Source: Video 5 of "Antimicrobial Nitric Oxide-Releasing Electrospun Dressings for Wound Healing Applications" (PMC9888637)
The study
The authors make electrospun membranes from blends of polycaprolactone (PCL) and gelatin, crosslinked with genipin, with or without a tethered nitric oxide (NO) donor, and test them as candidate wound dressings on bacteria and human skin cells.

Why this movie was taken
It is part of an indirect in vitro gap assay. Membranes were soaked in culture medium for 24 h and this leachate-containing medium was put on the cells. P75 is 75% PCL, 25% gelatin, without NO donor. The cells are human HaCaT keratinocytes, a monoclonal line expressing GFP (green, marks the cells). They were seeded in a two-well culture insert, and removing it after 6 h left a cell-free gap. Single view, fluorescence, 10x objective, one image every 30 min over 16 h (33 frames). No clock or scale bar in the frames; black side bands lie outside the image.

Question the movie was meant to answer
How do the cells and the gap between them behave over time in medium exposed to this membrane?

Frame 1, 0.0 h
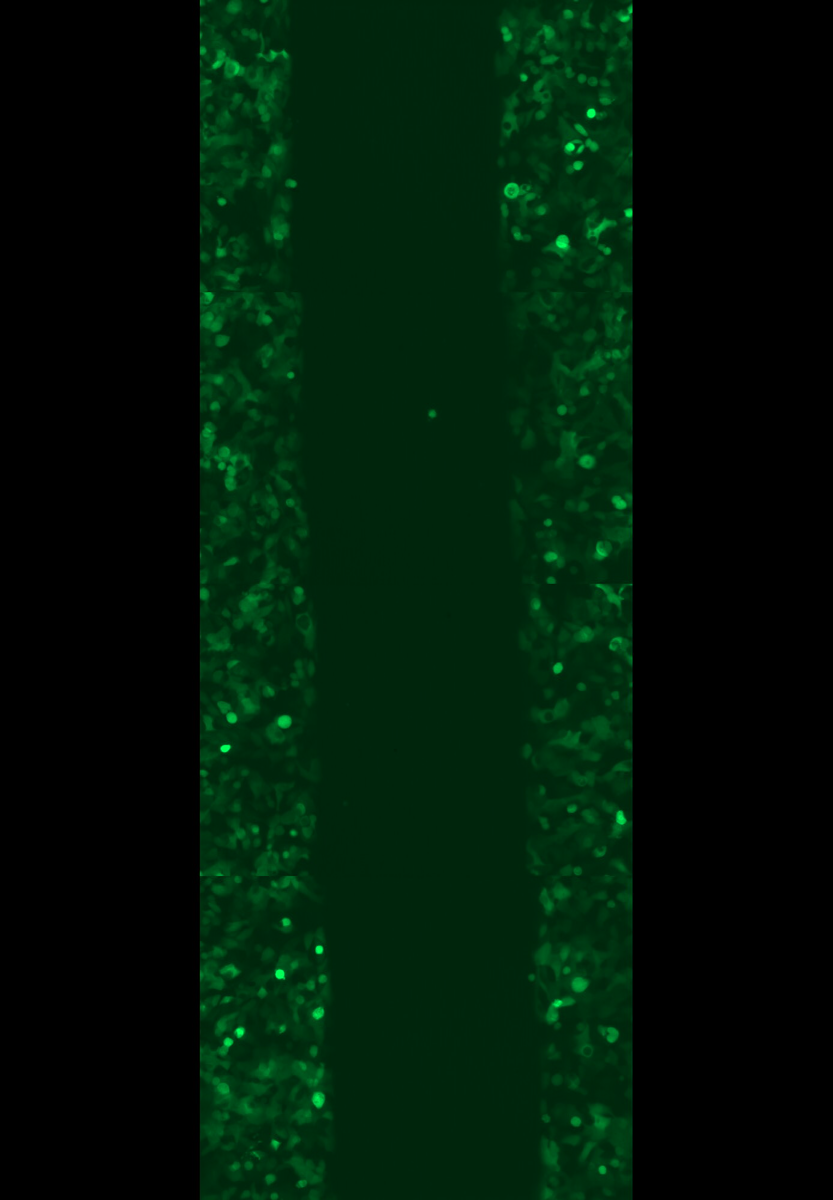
Two sheets of HaCaT keratinocytes, the cell type that resurfaces skin wounds, face each other across a strip of bare substrate. Keratinocytes at such a free edge normally polarise toward the open space, extend actin-driven lamellipodia, grip the substrate through integrins and pull their neighbours along through cadherin junctions. Over 16 h, crawling and spreading should contribute more to closure than division, since HaCaT cells typically take about a day to double. Here the cells never touch the membrane. The test is whether whatever P75 releases into the medium, perhaps gelatin fragments or residual genipin, lets them survive, spread and migrate.

At the start the gap is fully open, taking up about half the field's width, and holds only one isolated bright object, probably a stray cell or debris. Its margins are nearly straight because the insert wall set them; no cells were scraped, so this models a free edge rather than injury. Few protrusions reach into the gap yet. Behind the margins, many cells are spread or elongated, but dark spaces remain between them, so the layer may not be fully knit after only 6 h of attachment. Scattered bright, round cells, some right at the margin, could be incompletely spread, mitotic or dying; one frame cannot say which.

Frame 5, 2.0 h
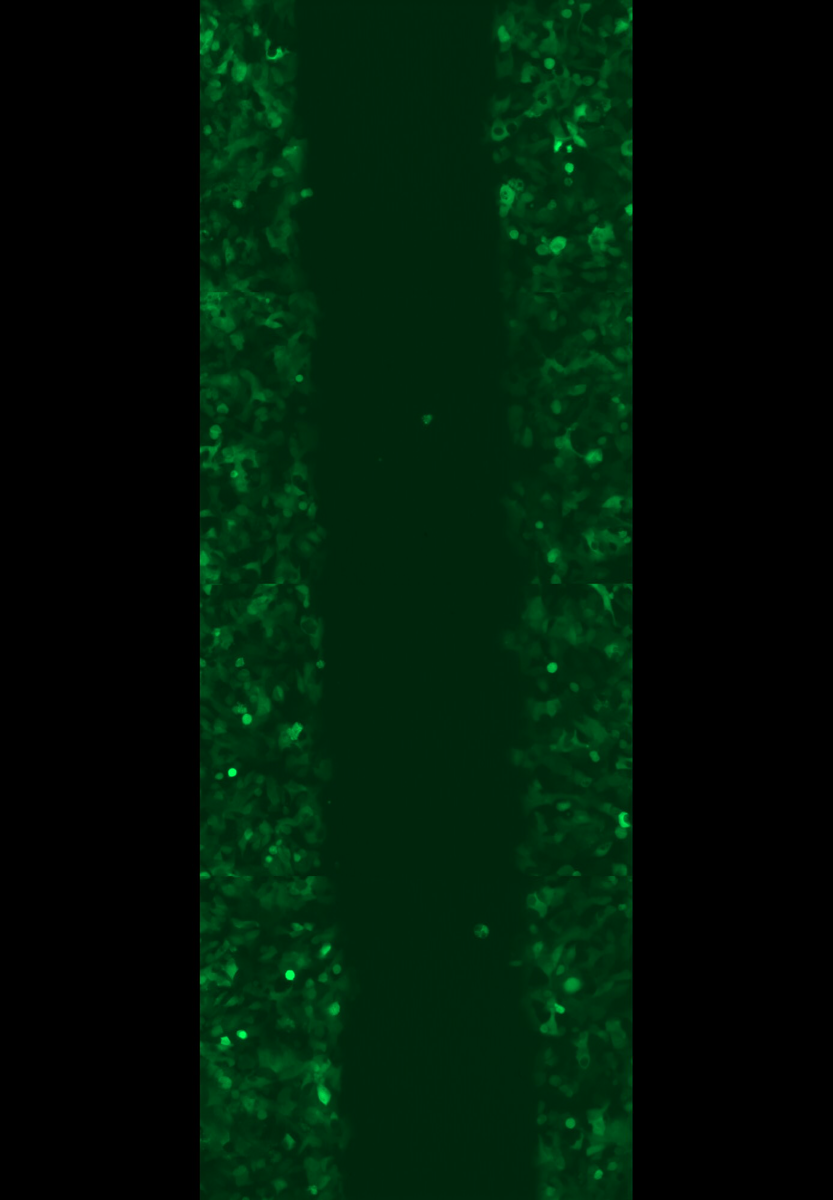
Both keratinocyte sheets have begun to close the gap, slowly and as continuous fronts. The margins have moved toward each other, narrowing the gap by very roughly a tenth, and stage drift could not shift both sides inward. Many bright cells behind the edges move the same way, which suggests that neighbours are carried along through their junctions, although cells spreading within the sheet could also push the margin out. No leader cell stands clearly ahead of either front.

The layer is also still knitting together. Dark spaces between cells shrink, and a round cell at the margin elongates and dims, as expected when GFP-filled cytoplasm flattens. Rounding therefore partly reflected incomplete spreading. Another round cell becomes rough and granular from about 1 h, which could be ruffling during spreading or blebbing before death. A small bright cell resolves into two bodies, perhaps by division or fragmentation.

A second isolated object appears in the gap by 0.5 h and stays put, probably a cell that settled from the medium. So far the leachate has not prevented spreading or migration.

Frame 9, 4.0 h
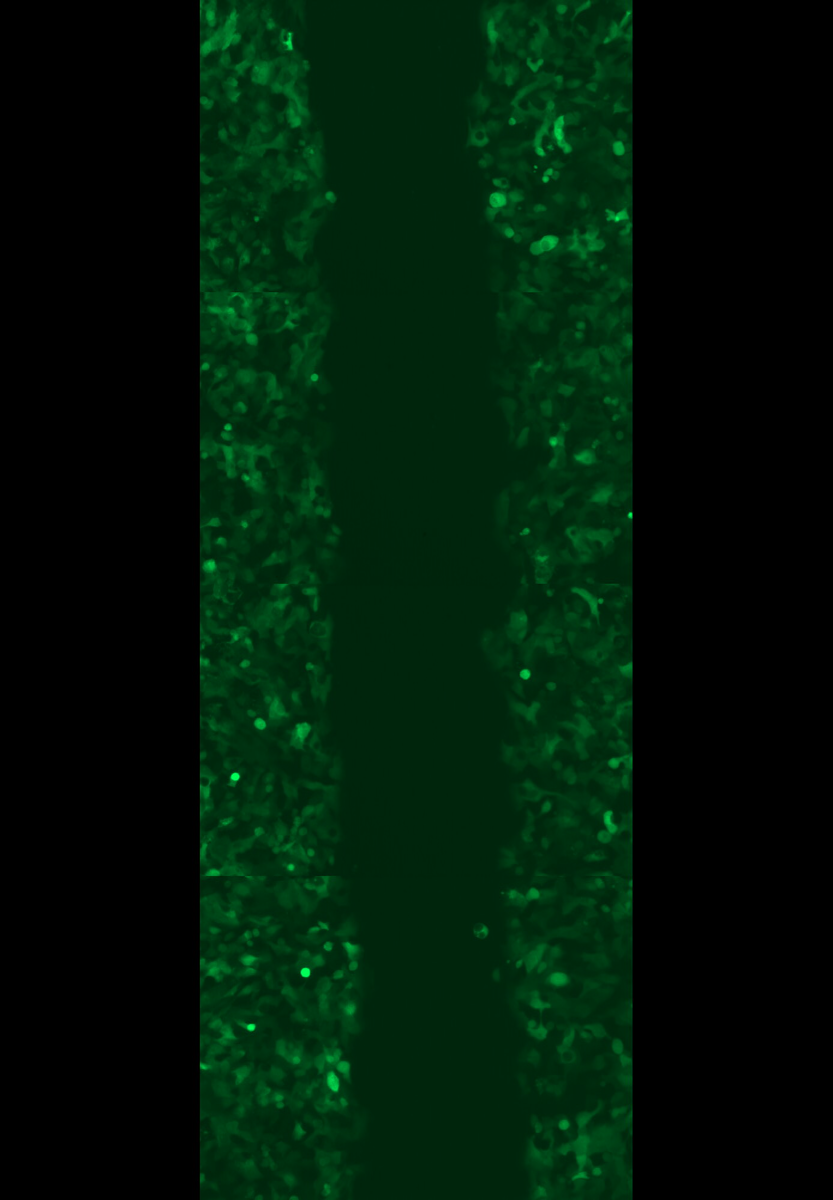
The keratinocytes speed up as they close the gap as two cohesive sheets: cells behind the margins now move about twice as fast as in the first two hours, and the gap loses roughly another seventh of its width. The early narrowing owed much to spreading at the edge; now the movement of the sheets accounts for nearly all of it. Such a build-up fits cells that are still flattening, gripping the substrate and knitting junctions before they pull together. Edge cells show what may drive it: one compact cell at the margin flares into a broad, dimmer fan facing the open space, as expected of a flattening lamellipodium, though the thin protrusion itself is barely resolved. No leader fingers form.

Cells well behind the front shift gapward about as fast as those near it, strengthening the case for coupled migration. Even a very bright cell that stays round for the full two hours is carried along, so it is probably lodged in or riding on the sheet. Ordinary mitosis should have finished sooner, so it may be arrested, dying or poorly attached. Deeper in one sheet, a bright cell comes to ring a round body, by engulfment, overlap or around a vacuole.

Of the two isolated bodies in the gap, the one already granular blurs into a pale disc and vanishes, probably through GFP leakage at death, or by lifting out of focus. The other stays put: lacking neighbours, it neither spreads nor migrates.

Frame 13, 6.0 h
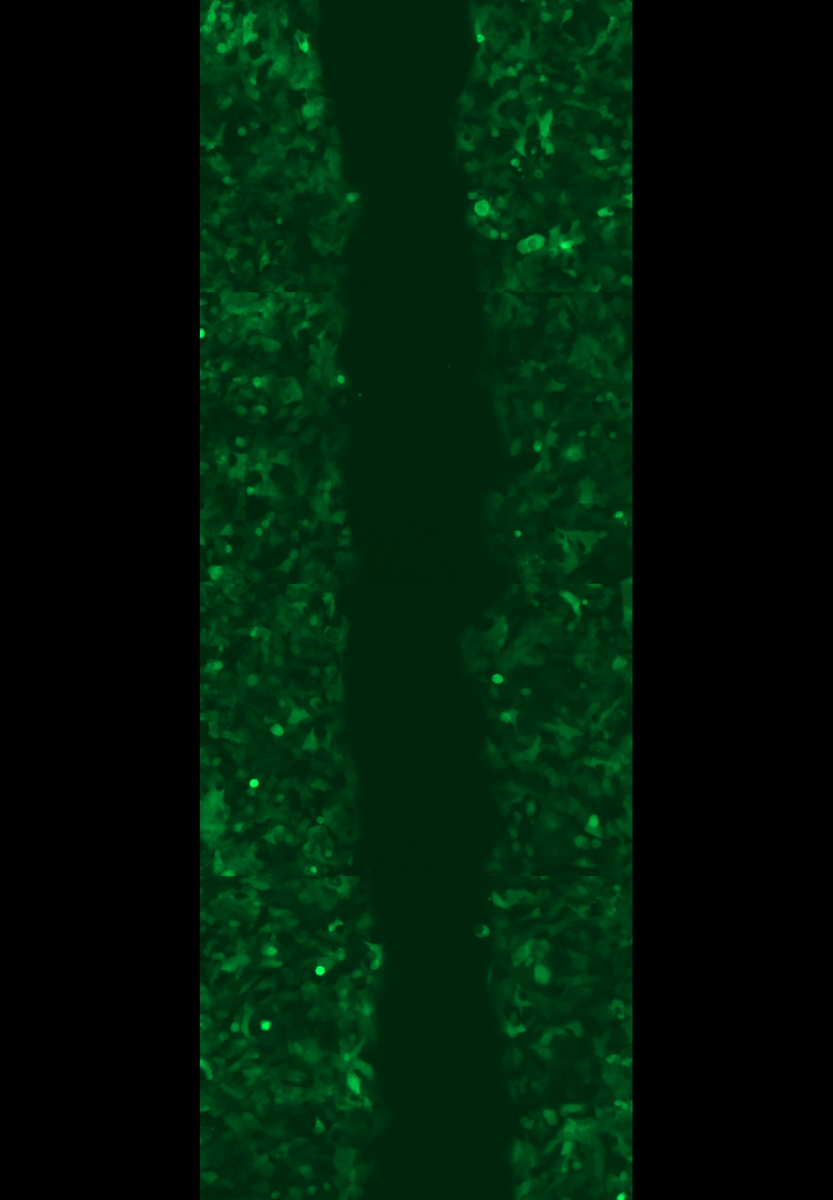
The two keratinocyte sheets are still gathering speed, though less sharply: cells move roughly a seventh faster than in the previous two hours, and the gap loses about another fifth of its width. Cells well behind both margins travel about as far as the edge, so whole bands of tissue are advancing, not just a stretching front row. Traction from edge cells transmitted through junctions would explain this, although rear cells may also crawl actively. The isolated body in the gap stays put while the nearby margin almost reaches it, ruling out drift.

The fan-shaped edge cell now keeps its broad side toward the gap and draws out a thin tail behind, suggesting front–rear polarity; no finger of followers forms. The cell that had turned rough and granular soon after the start has flattened by 4.5 h, so its roughness was probably ruffling during attachment rather than dying.

Two very bright cells remain round yet are carried forward, making ordinary mitosis still less likely. A crescent-shaped neighbour curves behind one, perhaps flowing around it. Leachate exposure has not stopped migration from accelerating, though only a control could exclude a milder effect.

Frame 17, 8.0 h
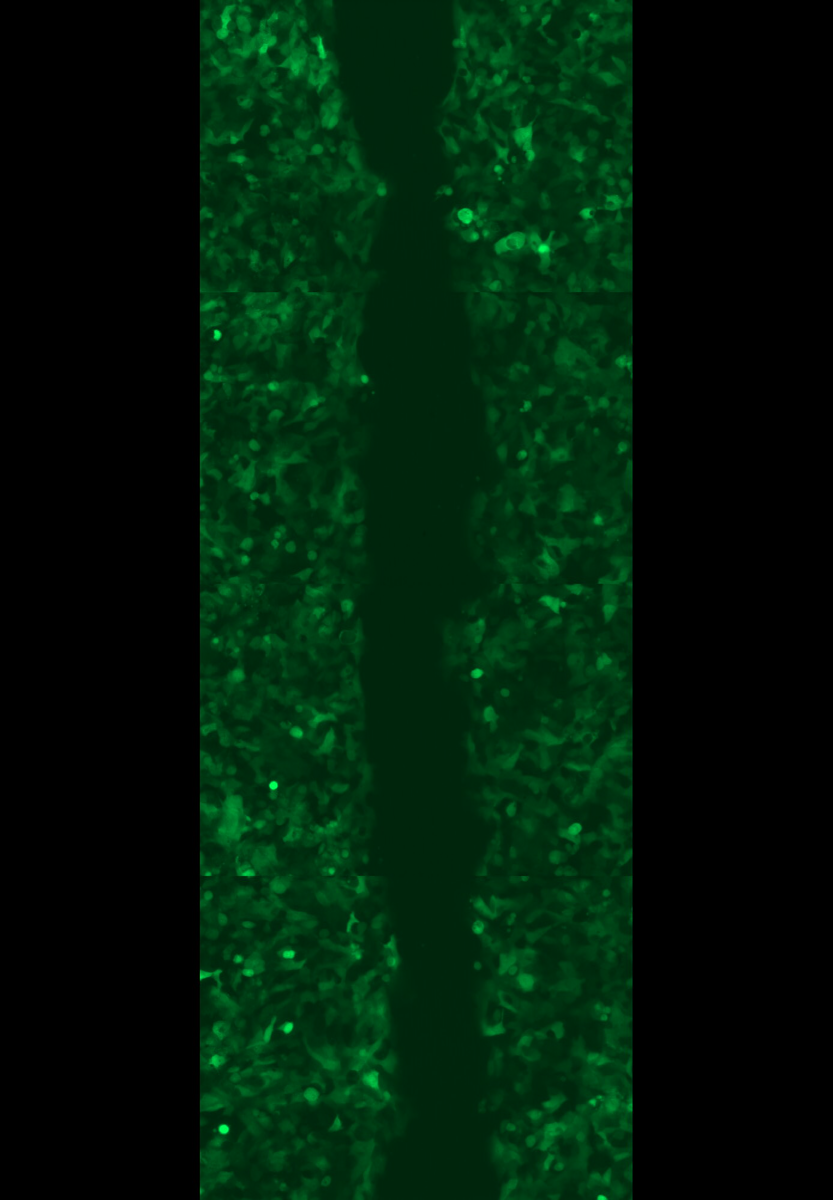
The keratinocytes keep closing the gap at a steady speed: both fronts advance about as far as in the previous two hours, which now removes over a quarter of the remaining width. One front has grown a blunt bulge with a small bright cell at its tip; with the opposite edge bulging to meet it, the gap is narrowest here. This suggests mild local leadership without long fingers. Elsewhere, a front draws level with the isolated body that had stayed put, though whether they adhere is unclear.

One persistently round cell jumps backward, away from the gap, between 6.5 and 7 h, then jumps again by 7.5 h. Crawling cannot explain this, so it was riding loosely on the sheet, not lodged in it as I had allowed. The other stays and draws out a short point, perhaps a late attempt to spread. A nearby cell rounds up and becomes two-lobed by 8 h, which fits division, though GFP cannot show chromosomes.

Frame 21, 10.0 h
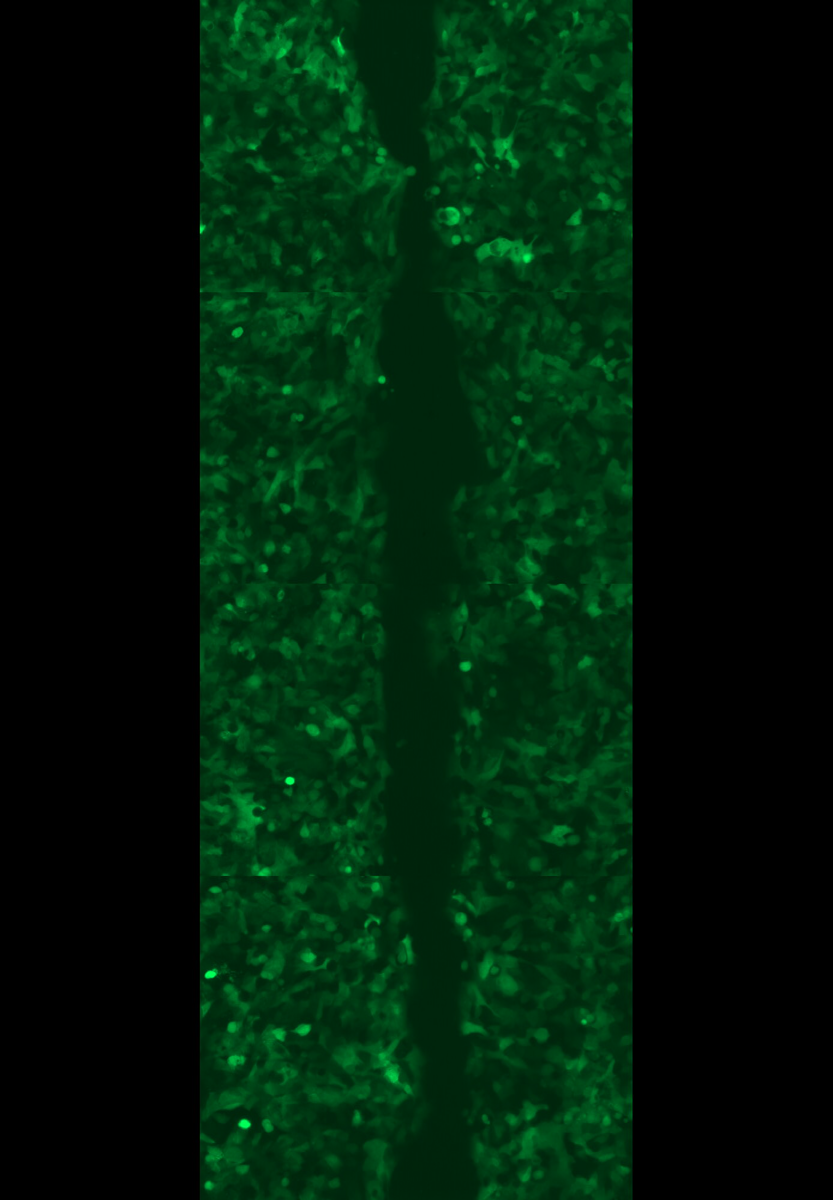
The keratinocyte sheets have reached a plateau speed, only slightly above the previous two hours, and remove nearly two fifths of the remaining gap. The blunt bulge sharpens into a point that almost reaches the opposite sheet. Flat, elongated cells behind converge on it and have been moving faster than cells elsewhere, so this short projection leads its front. The body at its very tip stays small and round, so the traction probably comes from the flat cells beneath and behind it, with junctions passing the pull on. Elsewhere, a notch stands out in the opposite margin. It is a remnant of a thinly populated bay present from the start; its margin still advances, at roughly two thirds of its neighbours' pace, so sparse cells explain it better than a complete local block. A small bright body at an edge, the formerly isolated one, now travels with the front, suggesting capture or pushing.

Behind the front, a spindle-shaped cell rounds up by 8.5–9 h and flattens again by 10 h, a course typical of mitosis, though daughters are unresolved. The two-lobed cell also respreads. Another cell retracts into a bright, compact body with a beaded, fragmenting tail, probably dying. Such isolated losses do not slow the sheets.

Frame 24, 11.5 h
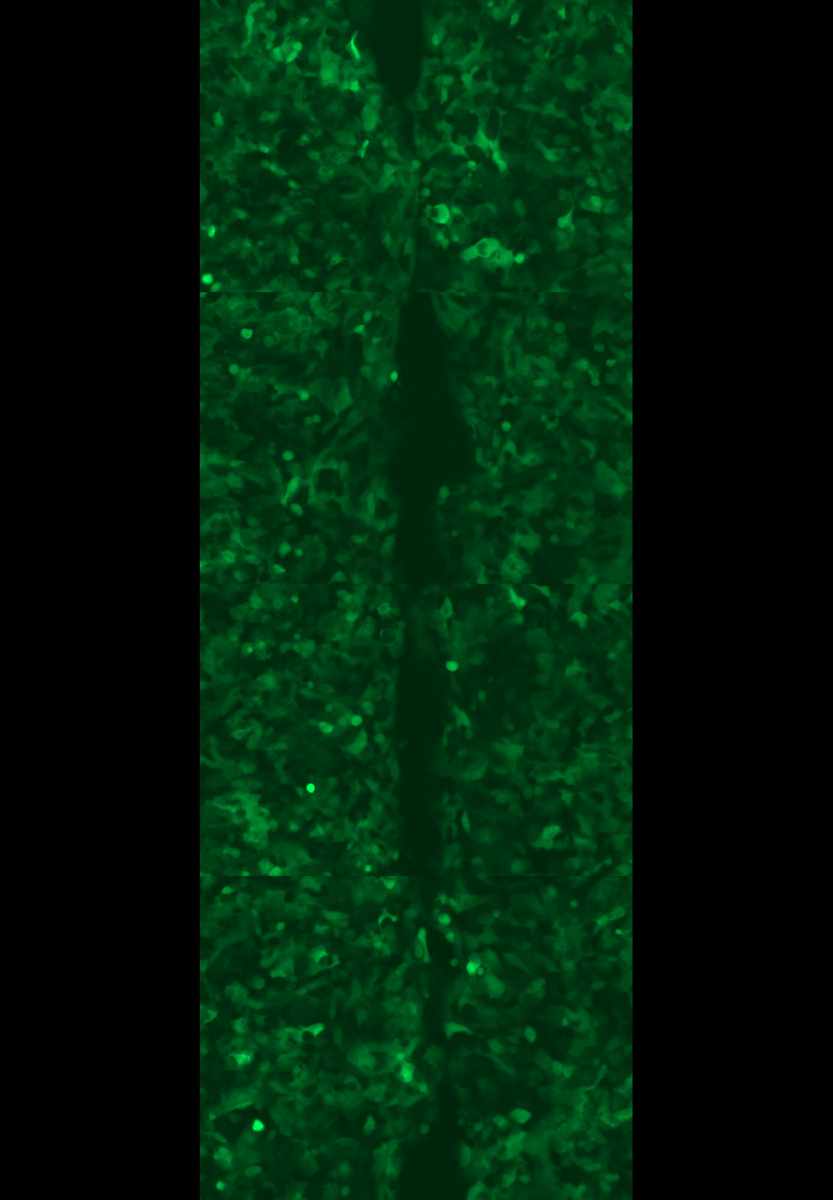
The two keratinocyte sheets have now met, and the open strip is breaking up into separate pockets. The opposing sheet closes the last distance to the pointed projection, whose tip stops at about 10.5 h. By 11 h they appear to touch. The closed stretch then lengthens in both directions, though a faint dark seam remains, so tight joining is unproven. This could be zippering, as new cadherin contacts draw adjacent edges together, but steady advance across a tapering gap would look the same.

Cells behind the projection had been the fastest in the view; once contact is made they drop to about the speed of cells beside open stretches, while those on the opposing side do not yet slow. This is an early hint of contact inhibition of locomotion, in which touching cells withdraw lamellipodia and stop pulling forward, but one side alone is weak support.

Elsewhere, advance continues at roughly the previous speed, leaving only a sliver along one stretch. The notch lags, but its margin now keeps pace, so sparse cells there only delay closure. The cell with the beaded tail breaks into faint specks by 10.5 h, as expected of death. Persistently bright, round cells are still carried along; no widespread rounding or detachment suggests leachate toxicity.

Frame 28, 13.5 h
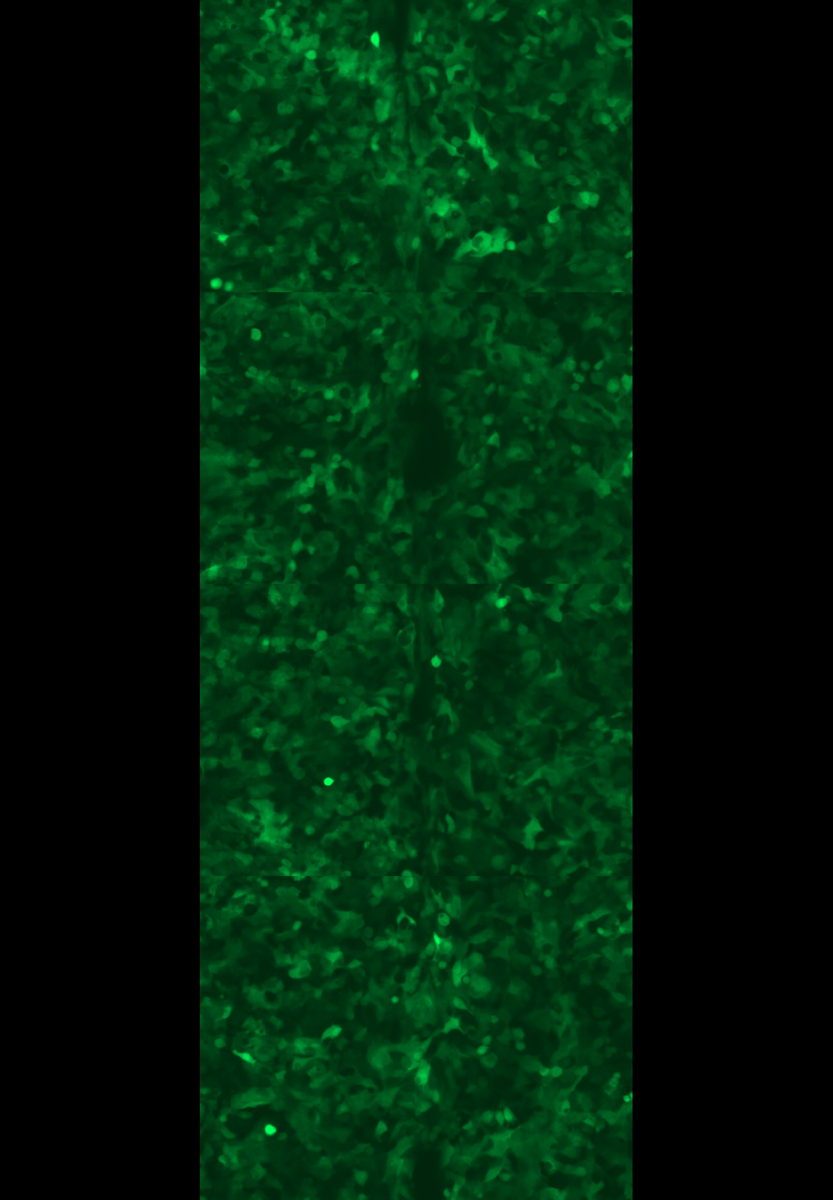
The two keratinocyte sheets have merged along most of their length, leaving faint seams, one rounded pocket at the former notch and a small opening at one end. Closure probably still depends on crawling: both open regions narrow by about as much as in earlier two-hour intervals. The notch now closes about as fast as its surroundings, so it is last because it started wider, not because its cells are still hindered. An actomyosin cable could help pull a rounded pocket shut, but GFP cannot show one.

Where the fronts meet, a triangular cell and a slender process from the opposite sheet end up apparently touching by 13.5 h, perhaps beginning a junction. Cells beside stretches closed earlier barely move, while those near newly closing stretches still shift gapward, supporting contact inhibition.

Just behind one front, a cell spreads around a small round neighbour, suggesting engulfment or simple overlap. Elsewhere, a crescent-shaped cell abruptly compacts by 13.5 h, through mitosis or death. Most cells remain spread, so toxicity is still not evident.

